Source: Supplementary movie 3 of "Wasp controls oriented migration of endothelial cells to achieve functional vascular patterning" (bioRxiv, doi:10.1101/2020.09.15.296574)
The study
The authors film blood vessels forming and remodelling in the trunk of living, anaesthetised zebrafish embryos, follow endothelial nuclei, and test the role of WASp (zebrafish gene wasb), a protein that promotes actin nucleation.

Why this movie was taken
It shows an older embryo injected with a morpholino against wasb (MO-wasb), listed as 5 days post-fertilization; other movies start at earlier stages. The line is Tg(fli1ep:Lifeact-EGFP); Tg(fli1:NLS-mCherry): endothelial F-actin is shown in inverted grey (dark = more signal) and endothelial nuclei in red. Single panel, trunk vasculature, spinning-disc confocal. In the paper, intersegmental vessels (ISVs) are the vessels running dorso-ventrally along the trunk. Printed scale bar 25 µm; no clock is visible, and frame interval and duration are not stated. The clideo.com mark comes from video-editing software. The black corners are outside the image.

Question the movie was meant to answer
What does the trunk vessel network look like at this late stage after wasb knockdown, and does it change during the recording?

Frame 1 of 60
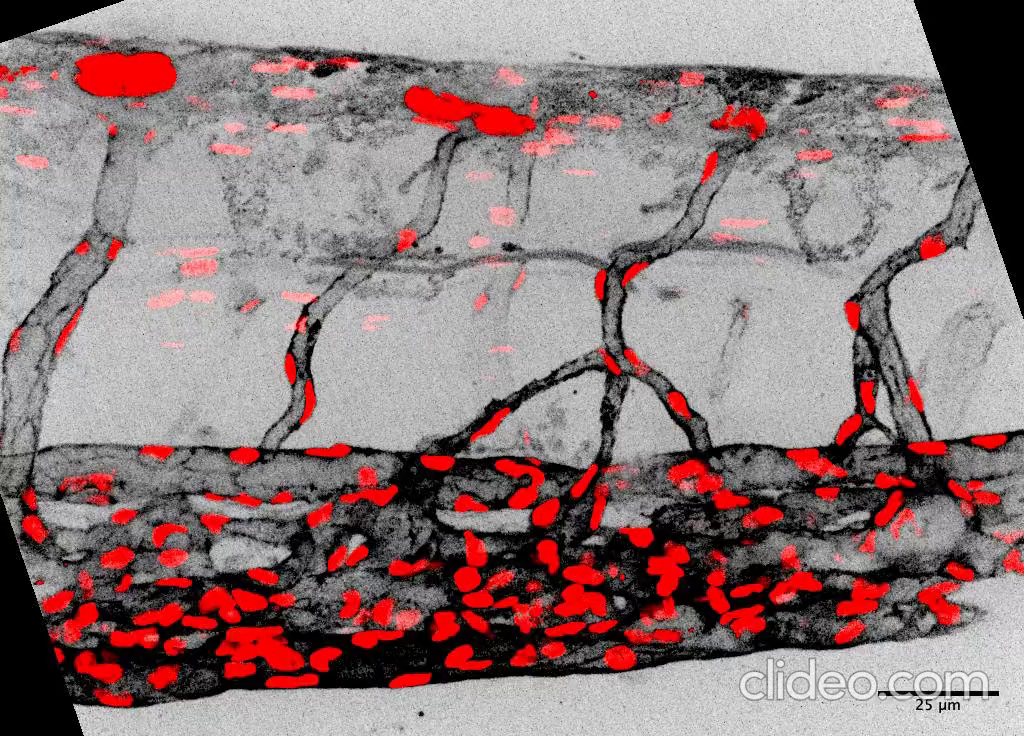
The trunk's endothelial network carries blood from the dorsal aorta up through the ISVs to a dorsal longitudinal vessel, and back down other ISVs to the vein and its caudal plexus. In normal embryos, ISVs first sprout from the aorta; around 1.5 days, secondary sprouts from the vein join many of them. Such an ISV briefly has both arterial and venous roots. It then loses the arterial root and becomes a vein, or loses the venous one and stays an artery, giving roughly equal numbers (PMC6737902). This pruning depends on directional endothelial migration, partly pre-specified and partly guided by flow, and powered by actin. WASp promotes branched actin nucleation through Arp2/3, so its knockdown asks whether vessels can still resolve these connections.

Here, at 5 days, remodelling looks incomplete. The central ISV splits into three roots: the middle one, and probably the oblique one, runs into actin-rich bands crossing the aorta toward the vein, while the third ends at the aortic roof. All three carry Lifeact-labelled walls, and nuclei lie along the outer two and at the middle root's base. Another ISV has a doubled root, with a wider limb that probably crosses to the vein and a narrower one footed on the aorta; two more look like single tubes. Paler cores suggest lumens, although flow is not shown. Surplus roots would fit failed pruning, but one frame without a control cannot establish that.

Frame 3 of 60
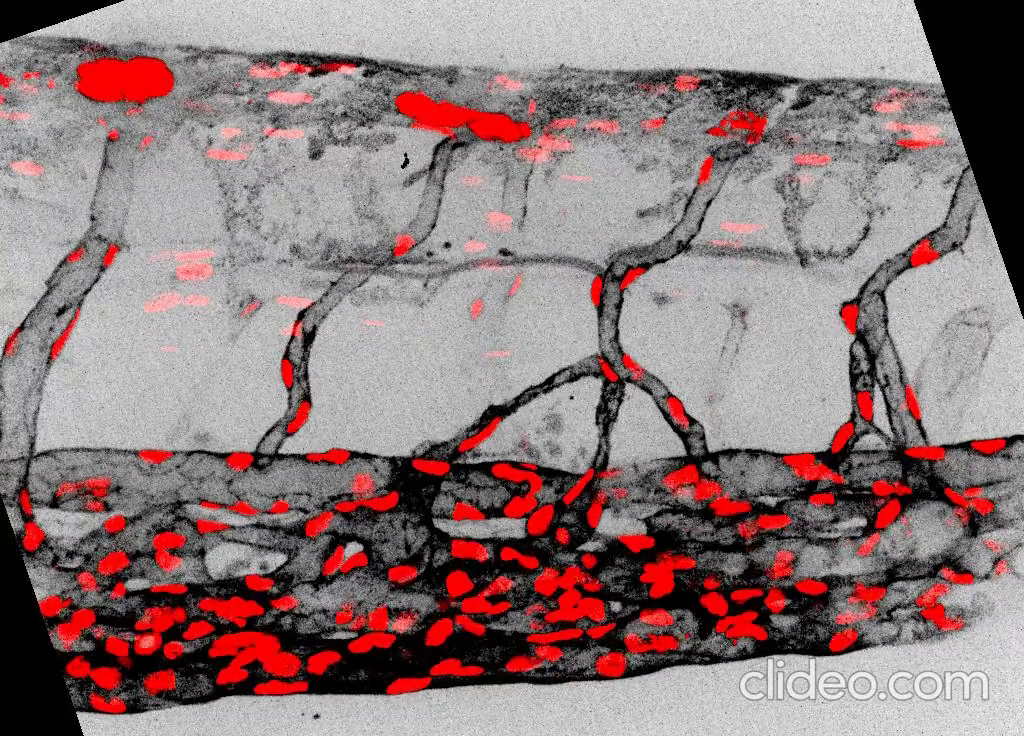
The ISV network is holding its connections while the caudal plexus beneath it is much busier. All three roots of the central ISV stay attached and lined with F-actin, and most of their nuclei keep their positions relative to the branch point. The exception is the oblique root's nucleus, which slips about 2 µm toward the aorta, too little to empty the root. The doubled root on the neighbouring ISV also persists.

One nucleus in the single-rooted ISV moves a little toward the aorta too, widening its gap from the nucleus above in both steps. That hints that endothelial cells can still shift within a stable tube.

Within the plexus, many nuclei change place or shape between frames. Some may be endothelial, but this region is also the larval blood-forming niche, and endothelium-derived blood progenitors can carry fli1 reporters, so probably part of this traffic is haematopoietic. Such movement should not be read as vessel remodelling, and the interval is too short to show that pruning has failed.

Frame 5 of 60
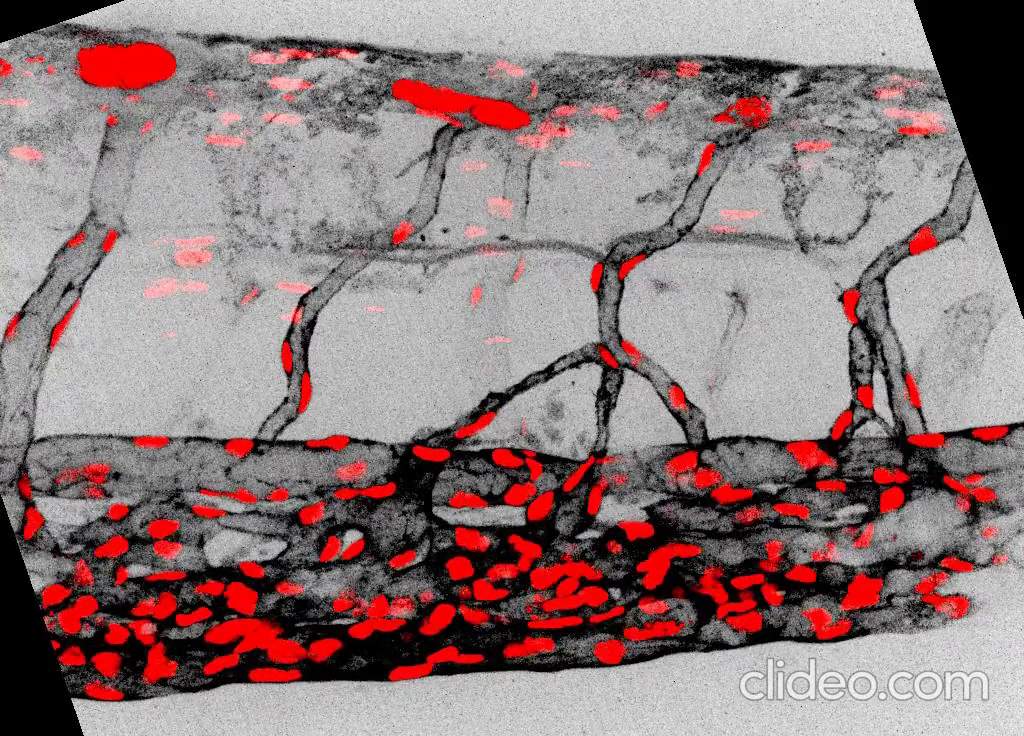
The ISVs still keep every surplus connection, and none of their branches is being emptied. Allowing for a small shift of the whole trunk, the nuclei in the three roots of the central ISV and in the neighbouring doubled root hold their places, and all these branches keep actin-rich walls.

The earlier hint of cell movement toward the aorta in the single-rooted ISV now looks weaker: the lower nucleus has come back dorsally, closing most of that gap early in the interval and turning to lie more upright along the wall. This is probably a local back-and-forth adjustment of an endothelial cell, not sustained migration.

Where the middle root meets the plexus, its elongated wall nuclei stay, but a small round nucleus beside them is displaced and then no longer recognisable. Its speed and shape suggest a mobile blood progenitor, though movement out of focus could also explain its loss. That contrast supports treating plexus traffic separately from vessel pruning.

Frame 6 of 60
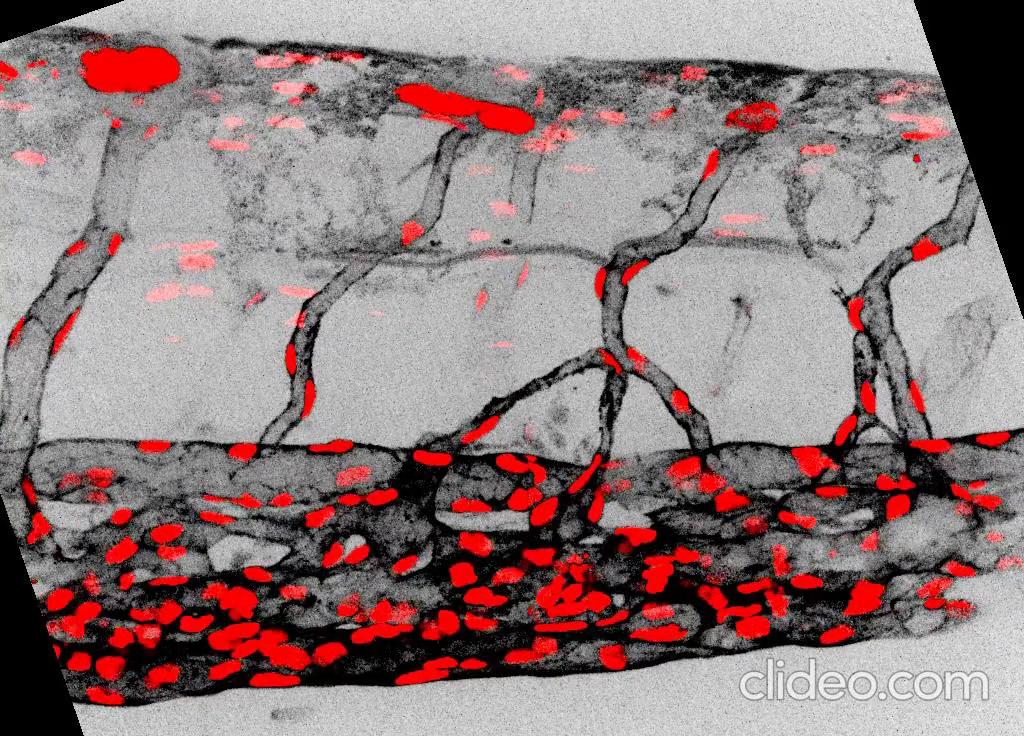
The ISVs hold their pattern again while cells in the caudal plexus keep rearranging. After allowing for a small drift of the whole trunk, the three roots of the central ISV and the neighbouring doubled root keep their attachments, actin-rich walls and nuclear positions. No cells are leaving a surplus root. In the single-rooted ISV, the two lower nuclei keep nearly the same spacing, which favours a local adjustment over sustained migration.

Below the middle root, nuclei in the plexus regroup within one step, and a long, bent nuclear signal now appears as separate pieces. Overlapping cells moving apart is likelier than division, since no condensed mitotic figure is visible. Nearby wall nuclei and the outlines of the vascular spaces persist, so probable blood progenitors are moving through a largely stable endothelial scaffold.

A short actin-rich spike looks clearer beside the doubled root's upper junction. It may be an endothelial protrusion, but it would need to persist or extend to suggest active remodelling.

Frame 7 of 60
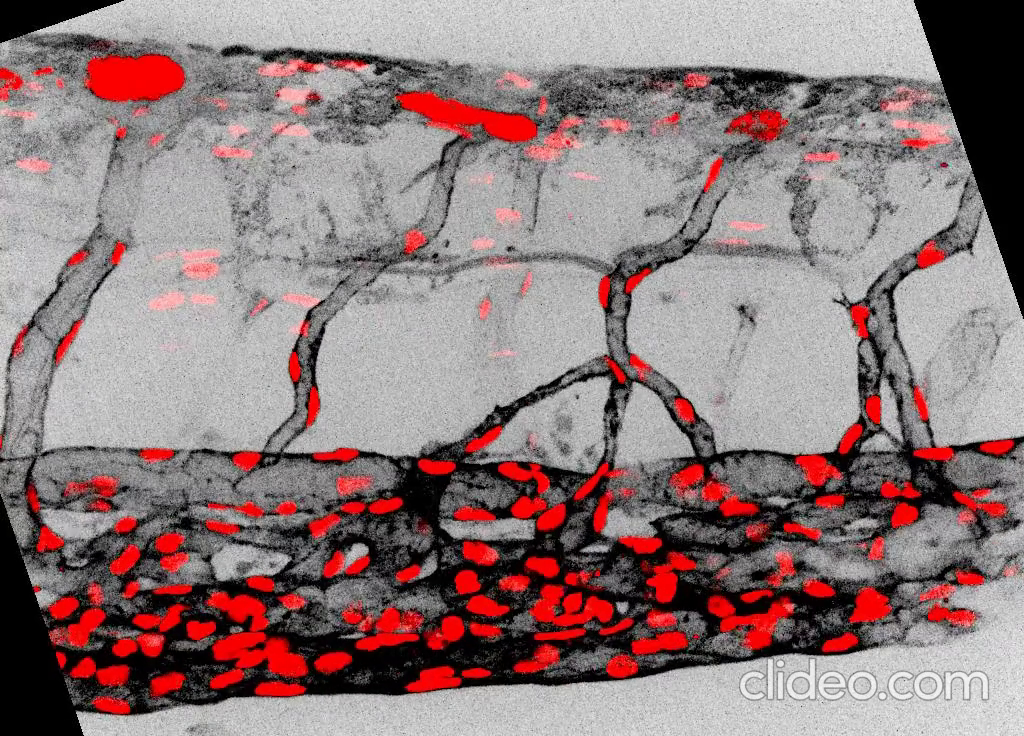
The surplus ISV roots remain in place for another step, with no sign of endothelial cells being withdrawn from them. Once the whole-trunk drift is discounted, nuclei in all three central roots and the doubled root keep their spacing from the junctions. A paler core is a little easier to follow in the upper part of the oblique central root, consistent with a lumen, although a slight focus change could reveal it without any widening.

The actin-rich spike at the doubled root's upper junction is still present but has not clearly lengthened. A small persistent endothelial protrusion is therefore more plausible than noise, but it is not evidence of a new sprout.

In the caudal plexus, nuclei below the middle root regroup again and their speckled upper edge shrinks, while elongated wall nuclei nearby stay put. Probably blood progenitors are shifting within the niche; fragmented signal alone does not show cell death.

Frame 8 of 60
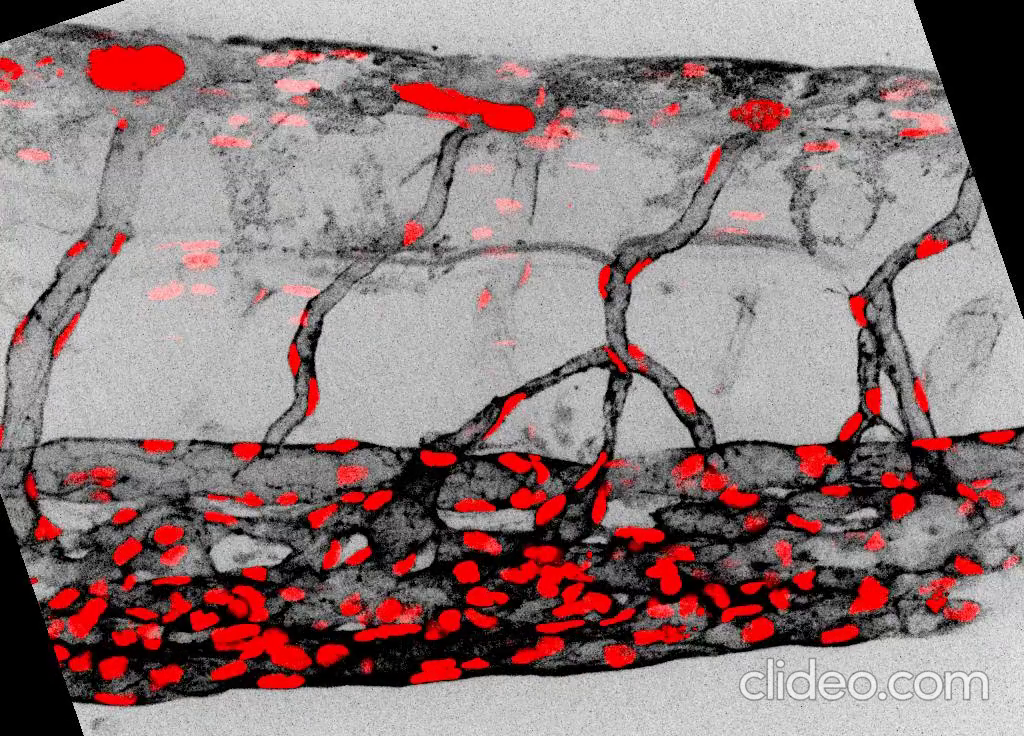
An endothelial cell in the oblique root of the central ISV moves up the vessel, away from the aorta, the first clear shift in a surplus root. Its nucleus was a compact oval below the small angle in the root's wall. In this single step it travels about 6 µm and lengthens from about 9 to 13 µm, so that it lies partly above that angle, with its broad end toward the branch point and a thin tail toward the aorta. The angle and neighbouring nuclei barely move once trunk drift is removed, so this is local.

The stretched shape suggests that the nucleus is being pulled through a narrow tube, probably by actomyosin as the cell migrates. Which root this is matters for the meaning. Its base runs into the actin-rich band crossing the aorta, so it may be venous, and endothelial cells in venous ISVs normally move dorsally, against the flow (PMC6294260). The root stays attached, with a paler core below the nucleus, so it is not regressing.

The spike on the doubled root's upper junction has become two thinner, longer processes, which favours exploratory filopodia. Plexus traffic continues.

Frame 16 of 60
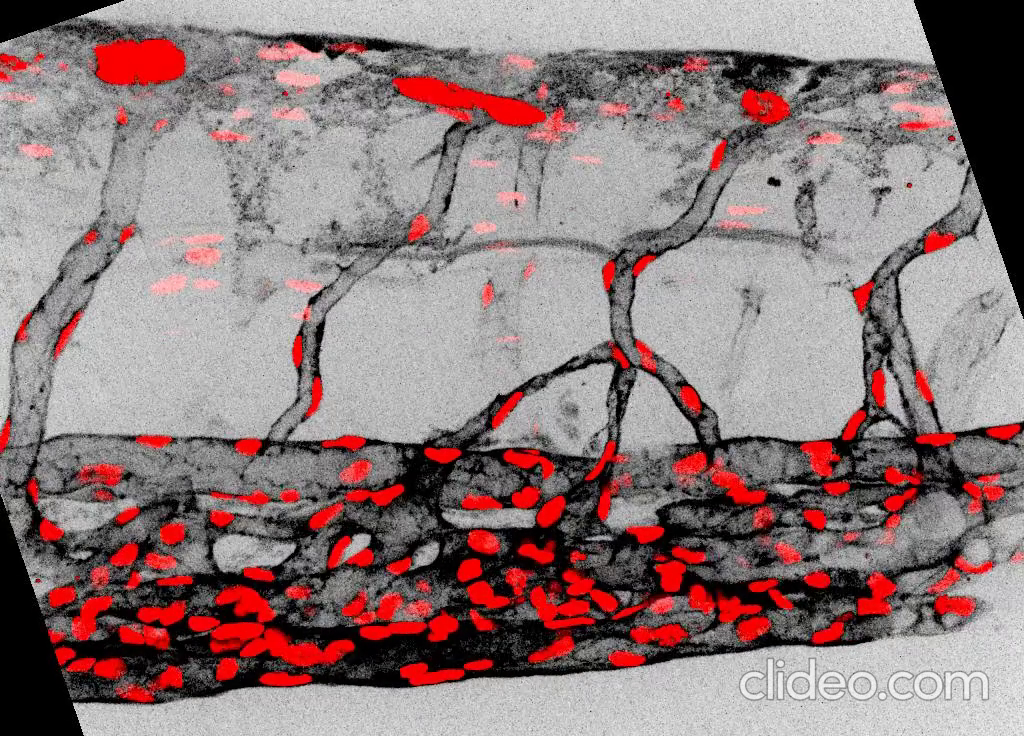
The surplus ISV roots persist, but endothelial cells inside them remain mobile. In the central ISV's oblique root, the cell that had begun to climb goes further at first, to about 10 µm above where it started, then slides back roughly halfway and shortens into a compact oval. It settles near where the last step left it, still some 6 µm above its original place, so this is a migration with partial recoil, not a simple stretch.

In the doubled root, the nucleus just above the lower fork changes from compact to elongated early in the interval and stays that way, with its upper end reaching dorsally. The nucleus at the upper junction also shifts 2–3 µm dorsally and becomes wedge-shaped beside its thin actin-rich processes, which persist and branch. This cell is probably beginning to explore the somite, while the lower one adjusts its shape within the tube; neither has left its branch.

All three central roots remain attached and their other nuclei hold position, apart from a slight dorsal shift at the middle root's base, while probable blood progenitors keep regrouping in the plexus. Local motility is therefore present, but no root is emptied.

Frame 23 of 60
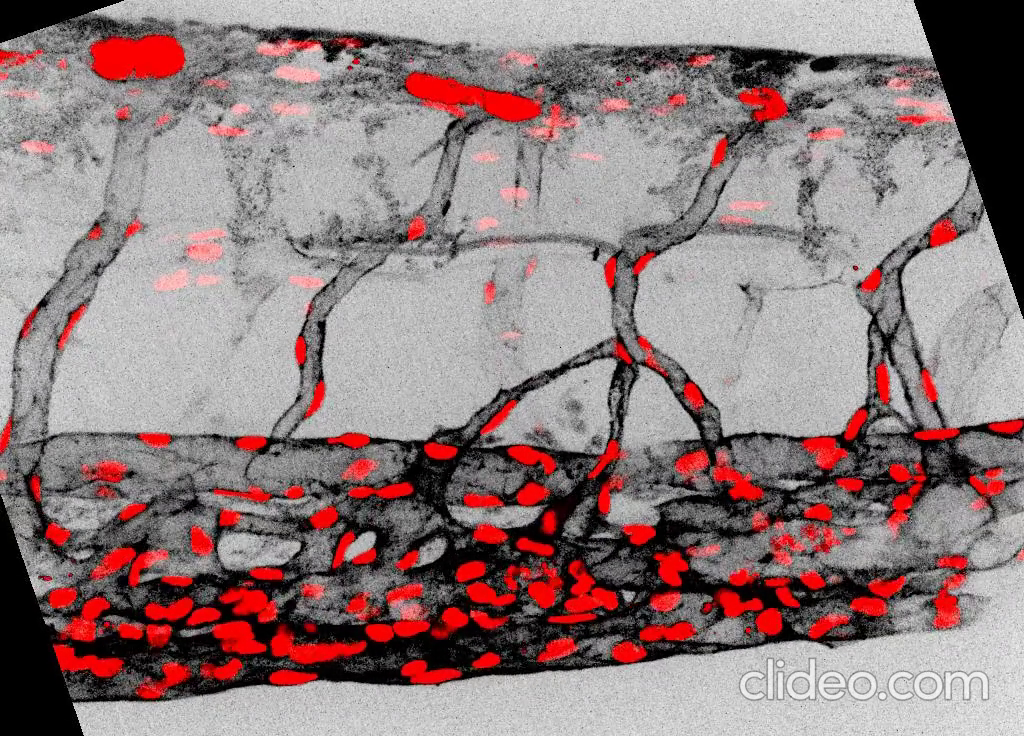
The surplus roots persist, but an endothelial cell in the doubled ISV is becoming more exploratory. The nucleus at its upper junction keeps moving dorsally, about 5 µm since the movement began, and rounds into a compact oval, so this looks like short-range migration. Beside it, the thin actin-rich process grows outward across the somite, reaching nearly 20 µm and almost touching a faint branched body there. Growth away from the junction favours a filopodium from this cell, though a contribution from the body at its far end is possible. Filopodia need mainly linear actin bundles, so one could form with little WASp. Both limbs stay attached.

In the central ISV's oblique root, the nucleus slides about 3 µm toward the aorta, mostly early, giving back more of its climb, and then largely holds there. With the root's identity uncertain, this cannot be called movement for or against pruning.

Beside the middle root's base, one nucleus abruptly becomes smaller within a dense Lifeact signal. The cell is probably rounding to divide, though one frame cannot exclude simple contraction. Plexus traffic continues.

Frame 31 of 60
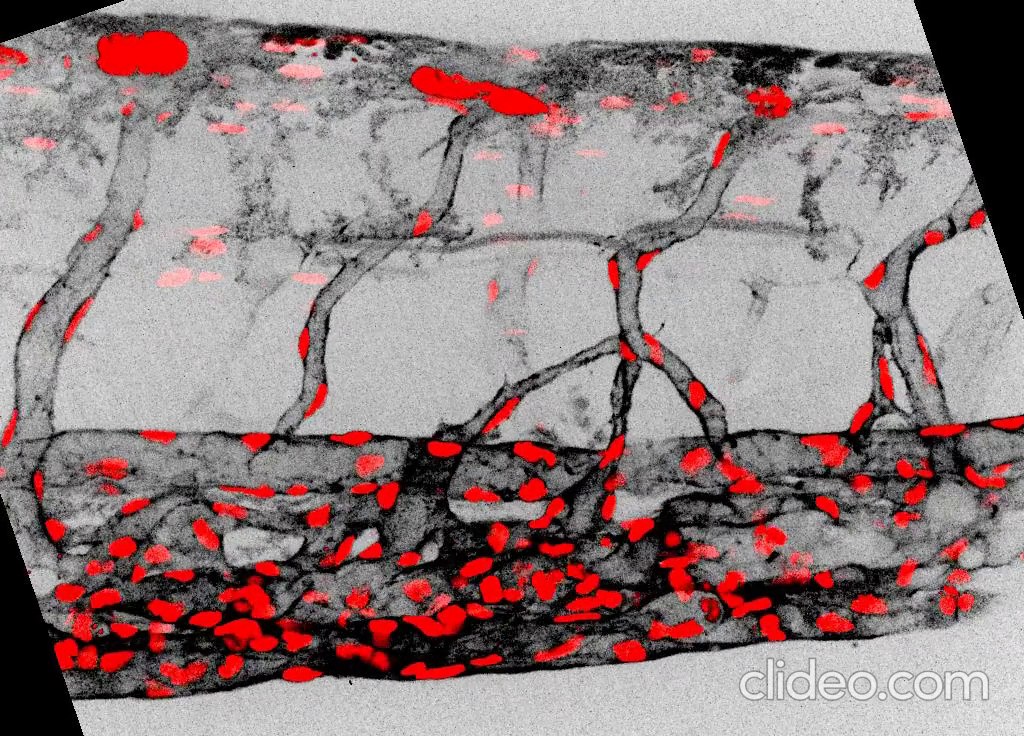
Two endothelial cells divide. Beside the middle root's base, the compact nucleus within dense Lifeact resolves into two between consecutive frames early in the interval. Just above the doubled ISV's upper junction, another nucleus shrinks inside a dense Lifeact patch, stays single for a few frames, then becomes two about 8 µm apart along the vessel in one step, with actin still dense between them. That sequence is mitotic rounding and cytokinesis rather than a nucleus arriving. Cytokinesis generally relies on formin-built actin and myosin, so it could proceed with little WASp. Neither division empties a limb.

Below the fork, the two limbs begin to differ. Late in the interval their fork opens dorsally by about 5 µm, leaving the upper part of the narrower limb separate and thin, while the wider limb broadens slightly and its nucleus stretches dorsally. This could be the first step of pruning, with flow perhaps shifting into the wider limb.

The long process fades while the branched body at its far end stays, so that body probably belongs to a separate cell. A new filopodium about 5 µm long appears at the central branch point, and all three central roots hold.

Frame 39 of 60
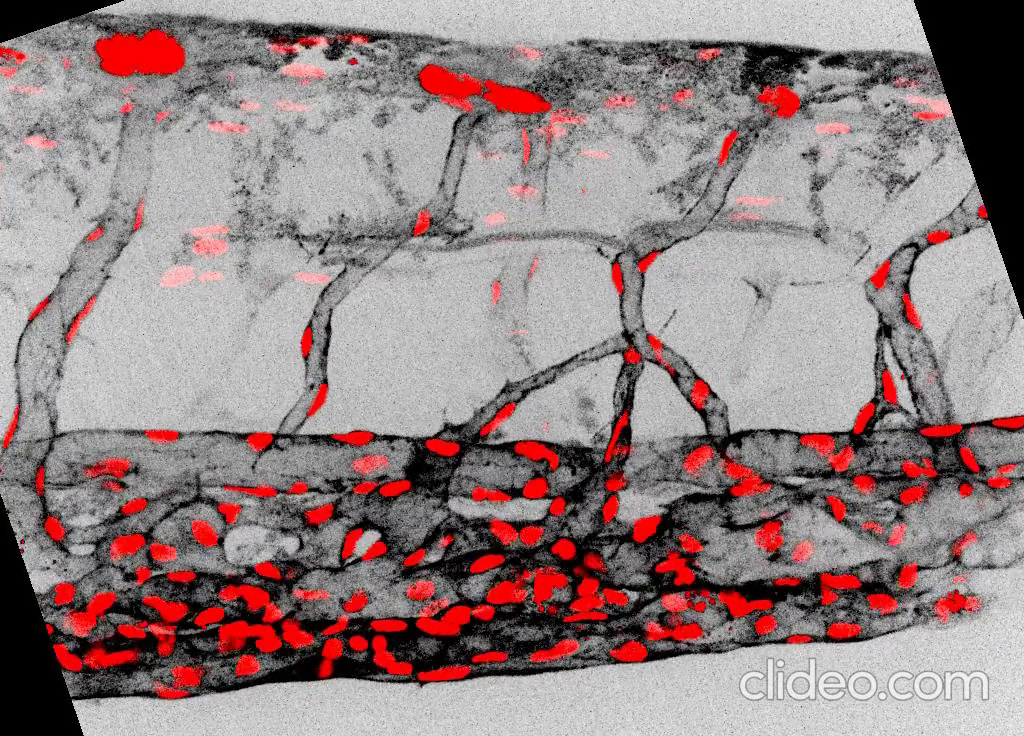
The doubled root is becoming unequal: its narrower limb thins while a cell climbs the wider one. Above its nucleus, the narrower limb has shrunk from about 5 µm across at the start to about 2 µm, with the fork held at its higher position. It still joins the trunk of the ISV and still holds its nucleus. This looks like lumen collapse before its cells leave, one of the known routes of vessel pruning (PMC4401649). As it is probably the aortic limb, its loss would leave a vein.

In the wider limb, the nucleus travels about 10 µm up to the junction and shortens, leaving only faint nuclear signal below it, yet the tube stays wide and attached. If this limb is venous, such dorsal, upstream migration is normal (PMC6294260), not a sign of emptying. The daughter nuclei above remain apart.

Late in the interval, the nucleus at the middle root's base climbs into that root and stretches into a thin spindle, probably squeezing into a narrow branch. The filopodium at the central branch point persists.

In the plexus, a rounded nucleus gives way to a lasting cluster of small round bodies, suggesting apoptosis or engulfed debris, though overlapping cells remain possible.

